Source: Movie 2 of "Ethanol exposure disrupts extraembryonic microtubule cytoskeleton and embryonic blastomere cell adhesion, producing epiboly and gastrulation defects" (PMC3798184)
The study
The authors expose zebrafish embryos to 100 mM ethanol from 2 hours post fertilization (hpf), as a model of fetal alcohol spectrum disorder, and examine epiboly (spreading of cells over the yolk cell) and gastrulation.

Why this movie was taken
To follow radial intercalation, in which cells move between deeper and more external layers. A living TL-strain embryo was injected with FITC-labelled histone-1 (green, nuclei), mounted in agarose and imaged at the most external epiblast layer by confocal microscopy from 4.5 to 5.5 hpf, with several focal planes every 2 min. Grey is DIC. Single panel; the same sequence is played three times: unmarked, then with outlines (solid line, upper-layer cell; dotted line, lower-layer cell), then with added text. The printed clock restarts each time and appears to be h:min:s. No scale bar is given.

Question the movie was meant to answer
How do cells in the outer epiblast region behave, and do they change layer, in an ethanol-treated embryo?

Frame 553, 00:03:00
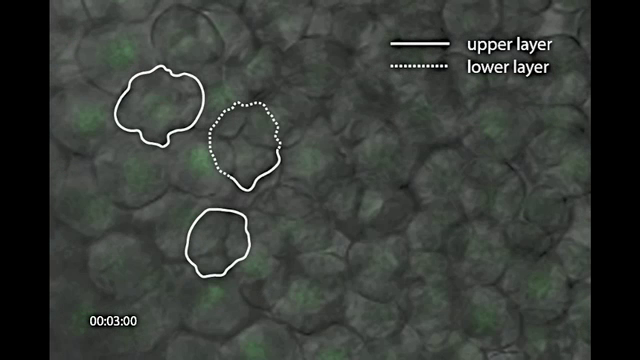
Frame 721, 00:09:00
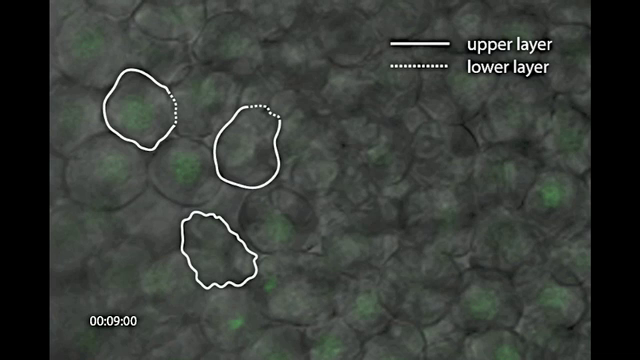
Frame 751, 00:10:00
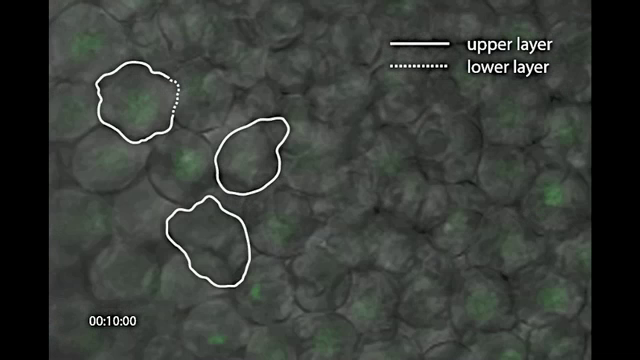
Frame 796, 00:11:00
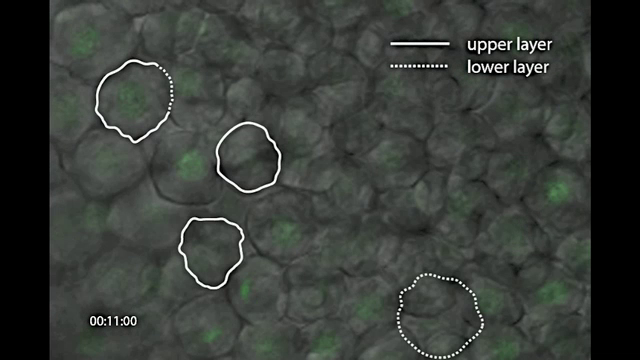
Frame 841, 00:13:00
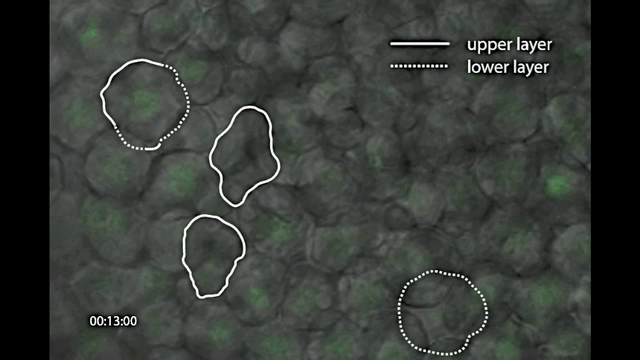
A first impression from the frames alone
Entering cells gain their first upper-layer edge on the same side of the field. Seen: the middle cell's first foothold (00:03) lies along its lower and right margin, and its second (00:07) on its right. The fourth cell's first edge (00:14 to 00:16) is lower right, growing to its lower half at 00:17. The fifth cell's lobes (00:21 to 00:22) are lower right. Four attempts in three separated cells therefore start on a shared side, although an upper arc appears elsewhere on the fourth cell at 00:18. Inference: entry may be directional, for example because cells climb along a tissue axis or a slope in the layer above. A tilted optical plane over the curved embryo would expose the same side of every cell and is the main rival. The top-left cell, whose right flank is lower from 00:09 to 00:18, does not fit a simple uniform tilt. The notes treated each foothold separately.

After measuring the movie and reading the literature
Shared entry side of cells is not established
Three outlined cells in an ethanol-treated fish embryo are each drawn with their first upper-layer edge at the lower right, but so are two of three in the untreated embryo, the sample is six hand-picked cells, and that side is also where cell borders show up best, so a real direction of entry is not established.

The test that would settle this cannot be run here: no z-stacks, membrane label or body axes are available. What follows concerns six hand-outlined cells in two embryos.

As a zebrafish blastoderm thins, deep cells squeeze into the layer above. The first reader noticed that outlined cells in the ethanol movie gain their first upper-layer edge on one side of the picture, and suggested directional entry.

The drawn pattern is present in 3 of 3 cells and 4 of 4 attempts. The middle cell first turns solid at 295 degrees and later at 354, the fourth at about 320-328, the fifth at about 299, where 270 is down and 360 is right. Agreement this close among three random cells has p = 0.024, but it was computed after the pattern was seen, and the authors chose the cells.

The untreated movie weakens the inference. Two of three entering cells start near lower right (312 and 286 degrees), one at upper right (68 degrees); these three are not concentrated (p = 0.48). All six together give p = 0.034. The tendency is therefore not specific to ethanol, and is shared in screen coordinates by two separately mounted embryos.

Two ordinary influences have partial support. First, visibility: at 5 of 6 footholds, other cells' completed outlines show stronger than average borders (p = 0.012), though dotted outlines give no such effect (p = 0.49; pooled 0.066). DIC gradients are strongest along the lower-right to upper-left axis in both movies. Second, gaps: in four cells, covering cells' edges are seen crossing the entering cell. The ridge measurement agrees in 4 of 6 cells and disagrees in 2 of 6, with two-sided p between 0.095 and 0.21; across all straddling frames it is positive in control (p = 0.012) and null in ethanol (p = 0.54). Gaps could explain where each cell appears, but not why sides agree. The fifth cell, where the gap test reverses, looks more like a true lobe.

Uniform tilt is unlikely, because the top-left cell is lower on the side where entering cells are higher.

The paper plots no foothold angle. It says ethanol cells extend lamellipodia in all directions, and Figure 3B draws upper edges on several sides. The nearest work I opened, PMC3744077, compares up with down movement, not in-plane side.

Seen: the arcs and their angles. Untested: any cause. The most economical reading is chance and selection with help from image contrast; real directional entry has about an 8% chance.

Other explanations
A. Uniform tilt of the optical plane, about 5%. It should expose the same side of every cell. Against in 2 cells: the ethanol top-left cell is LOWER at right or lower right, and the control right cell enters at 68 deg. A dome does not fit simply either: lower-right points to the field centre for the middle and fifth cells and away from it for the fourth (inference from positions). Brightness and sharpness gradients exist and differ between movies. The z-planes needed to measure tilt are not available.
B. DIC contrast or annotation bias as the main cause of the shared side, about 30%; as a contributor, about 50%. Evidence both ways is in the best explanation. Ethanol solid arcs have stronger borders than dotted arcs (0.72 units, p = 0.005; control 0.97, p = 0.076), but a truly in-focus edge would give that too. At first foothold this holds in 4 of 6 cells, not in the ethanol fifth (-1.38) or control middle (-0.16).
C. Chance plus selection of cells by the authors, about 50% as the main cause of agreement. p = 0.024 (3 ethanol cells) and 0.034 (6 cells) were computed after the pattern was noticed.
D. Real planar-directed entry, about 8%. For: 5 of 6 cells start between 286 and 326 deg, and R = 0.73. Against: control alone is not concentrated; 1 of 6 enters at 68 deg; the middle cell's second attempt is at 354 deg; the fifth cell becomes fully upper at 00:24 with no foothold; screen direction, not a body axis, is shared between two separately mounted embryos; Fig. 3B shows upper edges on varied sides.
E. True lobe or bleb, fifth cell only: bright folded lower-right margin, with the gap test reversed.

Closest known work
Nearest opened: PMC3744077 (Bensch et al. 2013; passages). Zebrafish sphere to 50% epiboly, 3D nuclear tracking; up and down intercalations about equal. Same process and near stage; differs in testing radial, not in-plane, direction, with no ethanol.
PMC3798184 (source; passages): same movies; protrusions in all directions under ethanol; no foothold angle.
PMC4865533 (Xenopus; passages): deep-cell protrusions in all directions with strong bias to the superficial layer; differs in species and is a radial bias.
PMC5364273 (search abstract only): surface-layer expansion coordinates doming; not in-plane side.
What would be left as new is only the in-plane angle of first emergence; my searches found no paper measuring it, but it is not established here.

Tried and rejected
- First segmentation missed key ethanol frames (50 outlines, 4 straddling); its ethanol result was discarded. The second gave 89 outlines and 24 straddling frames.
- Frame-wise control p of 0 replaced by rotating whole cells (p = 0.012).
- Gap test at first foothold only: 4 of 6 cells for, 2 against, two-sided p 0.095-0.21; the control left cell changes sign with the window (-0.69, +0.13, -0.37) and between segmentations (a check v 34). My earlier draft put gaps at about 75% combined and overstated this; lowered.
- Visibility test: solid template p = 0.012, dotted 0.49, both 0.066.
- 'Artefact' as a verdict was dropped because no single imaging cause was demonstrated.
- Ethanol versus control comparison of angles: not attempted formally, 3 cells each.
- Drift: small net shift in the main movie (summed about 14 px down, 15 px left), not tested as a cause.
- At low zoom control outlines looked all solid; enlarging showed fine dots.

